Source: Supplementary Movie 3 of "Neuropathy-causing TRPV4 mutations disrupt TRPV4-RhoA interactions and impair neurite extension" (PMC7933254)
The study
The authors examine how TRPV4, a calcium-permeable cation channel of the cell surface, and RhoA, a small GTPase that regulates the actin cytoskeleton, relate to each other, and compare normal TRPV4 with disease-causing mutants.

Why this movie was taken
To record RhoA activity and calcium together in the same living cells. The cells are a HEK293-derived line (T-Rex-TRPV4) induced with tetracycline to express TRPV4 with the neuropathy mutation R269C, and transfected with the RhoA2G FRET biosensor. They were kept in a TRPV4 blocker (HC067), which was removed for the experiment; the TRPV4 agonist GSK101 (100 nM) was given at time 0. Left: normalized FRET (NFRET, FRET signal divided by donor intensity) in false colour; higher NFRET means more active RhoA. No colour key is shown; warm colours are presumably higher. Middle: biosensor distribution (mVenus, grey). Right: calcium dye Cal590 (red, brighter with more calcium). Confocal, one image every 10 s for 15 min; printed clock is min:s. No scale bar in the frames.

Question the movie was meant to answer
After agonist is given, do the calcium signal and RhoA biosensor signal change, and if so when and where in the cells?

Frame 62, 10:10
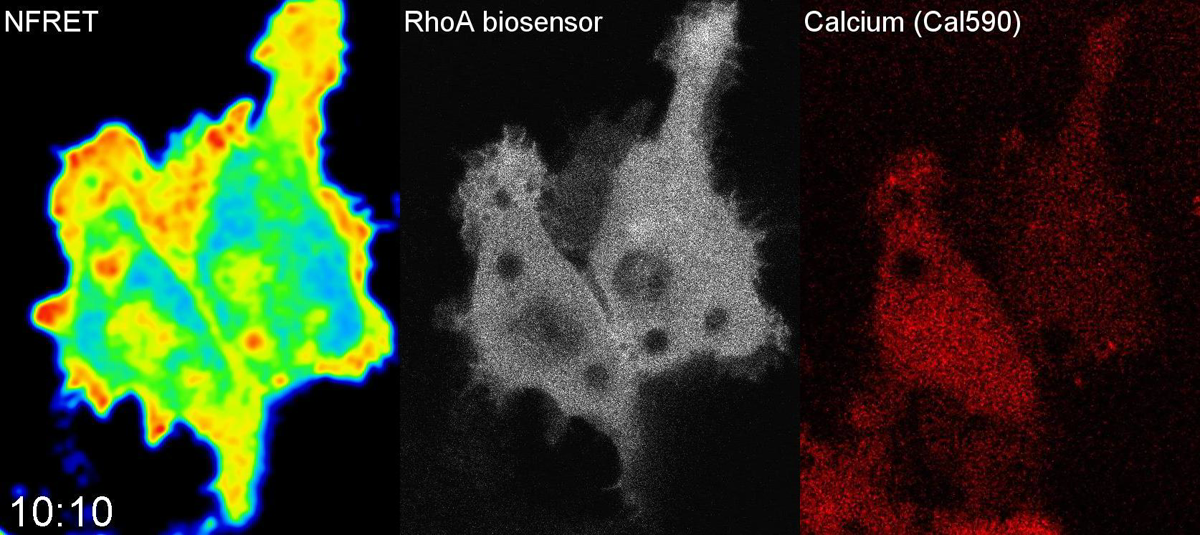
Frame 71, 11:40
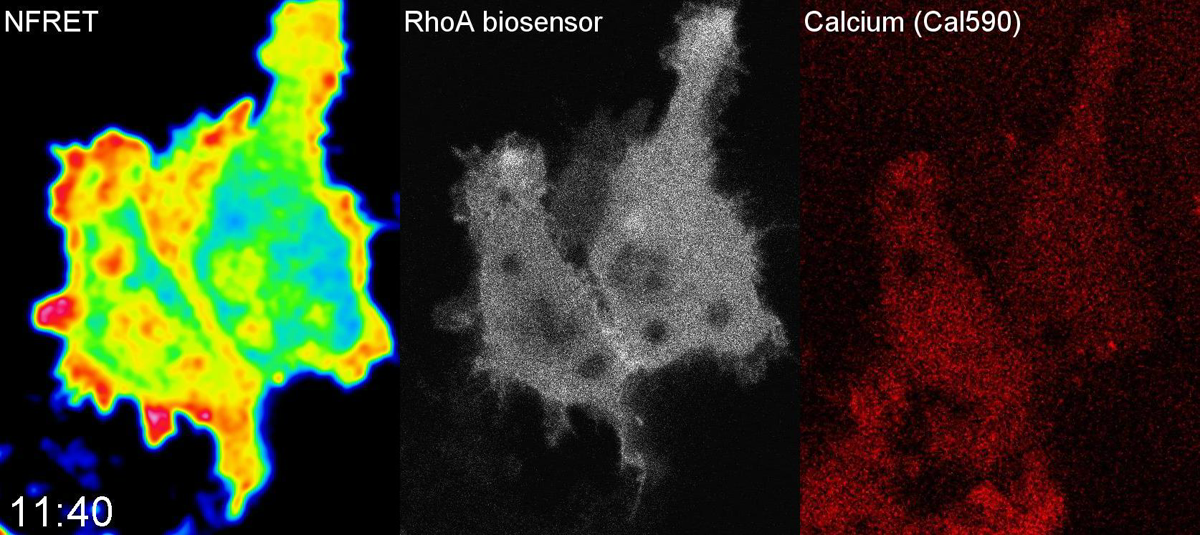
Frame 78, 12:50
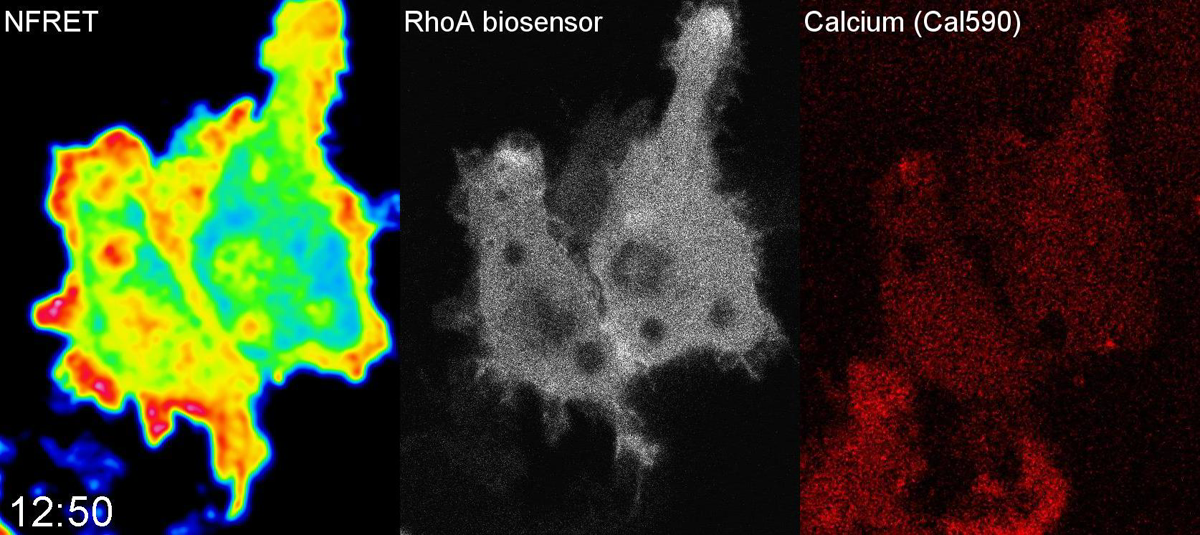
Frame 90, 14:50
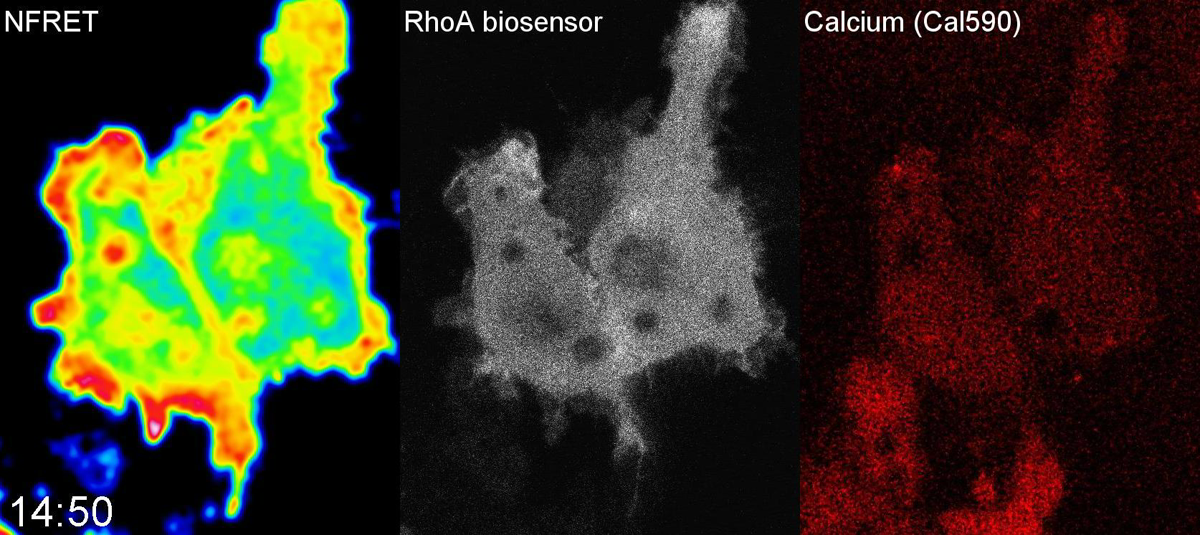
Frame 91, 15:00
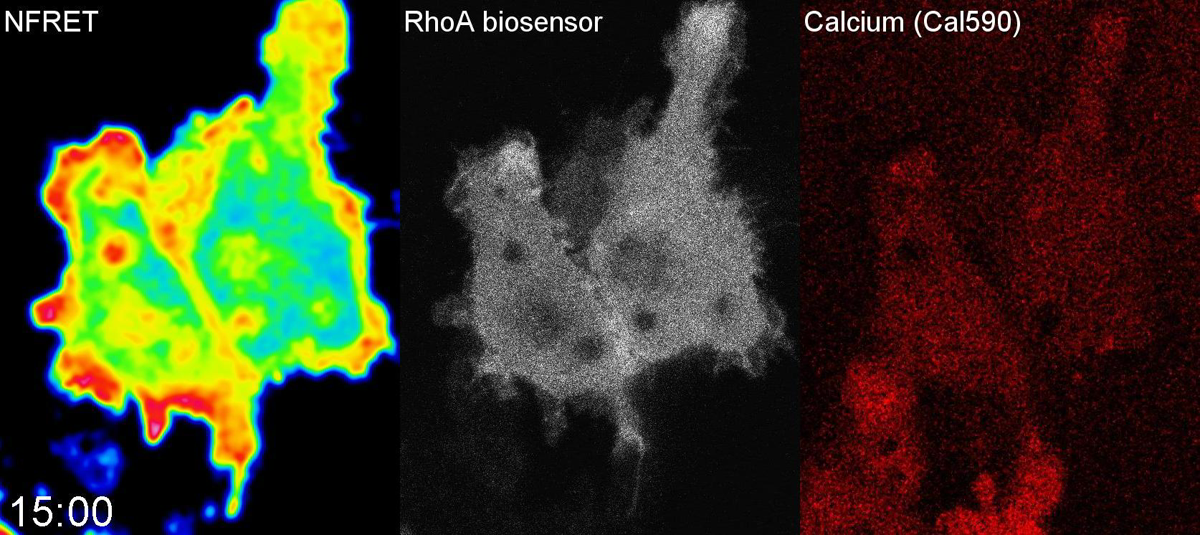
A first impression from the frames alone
Two touching cells reach similar calcium-dye brightness but hold different RhoA states, as if RhoA remembers the calcium peak. Seen: by 12:30-12:50 the left-hand cell's Cal590 has fallen to about its neighbour's level, yet its NFRET stays broadly raised while the neighbour keeps wide low-NFRET areas. The neighbour reached that level slowly and never peaked. Inference: RhoA may respond to how fast or how far calcium rises and then stay on, through a lasting GEF or kinase state, positive feedback or slow GAP action. Simpler readings are slow sensor reversal, or unequal dye loading so that equal brightness is not equal calcium. Cal590 is not ratiometric and only one cell responds.

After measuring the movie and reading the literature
RhoA lags and outlasts one cell's calcium peak
In the one cell that responded, the RhoA signal peaks about two minutes after calcium and stays partly high for a few minutes, but that cell's calcium also stays above its own resting level and above its neighbour's, so the two-cell comparison does not show that RhoA remembers the calcium peak.

Untested first: nothing in these movies clamps calcium, blocks TRPV4 after the peak or measures the sensor's off-rate, so neither memory nor its absence can be proved. Everything below rests on one responding cell and one neighbour.

Two touching TRPV4-R269C cells carry the RhoA sensor. About nine minutes after agonist the left cell's calcium dye brightens, peaking near 10:20; its RhoA signal peaks at 12:30. The right cell shows no such event. The first reader saw the cells as equally bright in calcium dye by 12:30-12:50 yet different in RhoA, and suggested that RhoA remembers the peak.

The RhoA half holds. Decoded NFRET rose from 0.412 to 0.486 in the left cell and ended at 0.456; the right cell drifted from 0.371 to 0.356. The calcium half does not. The smoothed raw left/right ratio never falls below 1.25. After background subtraction the left cell is 40-50% brighter. Against its own baseline it is about fourfold up, the right about 1.65-fold. Before the response the left cell was the dimmer (ratio 0.61), so equal brightness would not have meant equal calcium. The right cell's low NFRET also existed beforehand.

Is memory needed? NFRET against calcium makes an open loop, but any delayed response does. A memoryless follower with 40 s delay and 1.8 min time constant fits 6:00-15:00. Three results go against it or weaken it: a fit to the rise alone under-predicts the tail (0.428-0.445 against 0.455 at 15:00) with quite different parameters; the right cell is predicted to rise by 0.014 but falls by 0.015 unless its drift is removed; and left-cell mVenus dips about 6% at the NFRET peak, so a small shape or focus contribution is possible. NFRET noise also matches a time blur of 20 s, which smears onset but cannot give minutes of persistence.

The other movies lack calcium. In them 6 of 7 ROIs show an NFRET peak then a fall, with 0 to 84% of the rise left at movie end; the seventh gave no usable peak. Movie 2 ends only about a minute after its peaks.

The source paper plots this cell: in Fig. 5g calcium is roughly 0.25-0.4 of peak while NFRET is about 0.75 at 14 min. In the passages read it does not discuss that tail or the neighbour. The idea is known: in astrocytes brief calcium, then removed, leaves RhoA active for over 20 minutes.

Verdict: the RhoA difference is seen, the calcium equality is not, and memory is unsupported though not excluded.

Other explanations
1. RhoA stays on by memory (lasting GEF or kinase state, feedback, slow GAP), about 20%. Needs calcium returned to baseline, which did not happen here. For: PMC5177924, RhoA active beyond 20 min after brief calcium in astrocytes; hold-out tail exceeds prediction by 0.01-0.03. Against: L calcium still about 4 times baseline; L NFRET already falling; full record fits without memory.

2. Slow sensor off-rate or temporal filtering, which may be part of the delay. For: time blur of sigma 20 s. Against as sole cause: the blur is too short for minutes, and a related sensor (DORA-RhoA) rises with a 21.5 s half-time and is reversible. RhoA2G's own off-rate was not found; untested.

3. Unequal dye loading, bleed-through or background makes brightness non-comparable, about 90%, compatible with all the others. For: baseline L/R ratio 0.61; background differs by region and drifts; R's stalk net signal barely changes (28.9 to 30.3) while its body rises.

4. R has little functional TRPV4 or weak RhoA coupling: about 10% as sole cause; not measured.

5. Focus or contraction changes inflate L NFRET: about 8%. For: L mVenus is about 6% lower at the NFRET peak and recovers as NFRET falls. Against: NFRET is a ratio; 92% of boxes across L rise.

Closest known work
Nearest, PMC5177924 (opened): joint calcium and RhoA FRET-FLIM in astrocytes. RhoA activates within 1 min of the calcium transient and persists beyond 20 min; ionophore followed by calcium removal still gives early and late RhoA activity. Same: RhoA outlasts transient calcium. Differs: astrocytes, ATP or ionophore, G-GECO, calcium cut off, n = 12-14, no TRPV4. Left as new here: only the side-by-side comparison of two cells, whose premise (equal calcium) failed.

PMC11548655 (opened): ionomycin raises RhoA FRET biphasically, above baseline between peaks. It cites a 2022 J Cell Biol paper titled 'Mechanosensitive Calcium Flashes Promote Sustained RhoA Activation during Tight Junction Remodeling'; searched for, not retrieved, title only.

PMC6125323 (opened): histamine raises RhoA FRET, no longer significant at 10 min; calcium chelation reduces RhoA activation.

PMC4592971 (opened): related RhoA sensor is fast and reversible.

PMC7933254 (source, opened): Fig. 5g plots the same cell.

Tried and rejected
Equal Cal590 in the two cells: rejected with raw values, two background choices and small boxes. Instantaneous calcium-RhoA relation: rejected, NFRET against Cal590 traces an open loop in L. The loop as proof of memory: rejected, since a simple delayed follower also draws one. Hold-out fit: mildly against the simple follower and parameters unstable. R as a test of the follower: not usable, the result depends on drift correction. Temporal blur as cause of persistence: rejected, 20 s is too short. Saturation: saturated pixel counts in sampled frames do not change with the response.

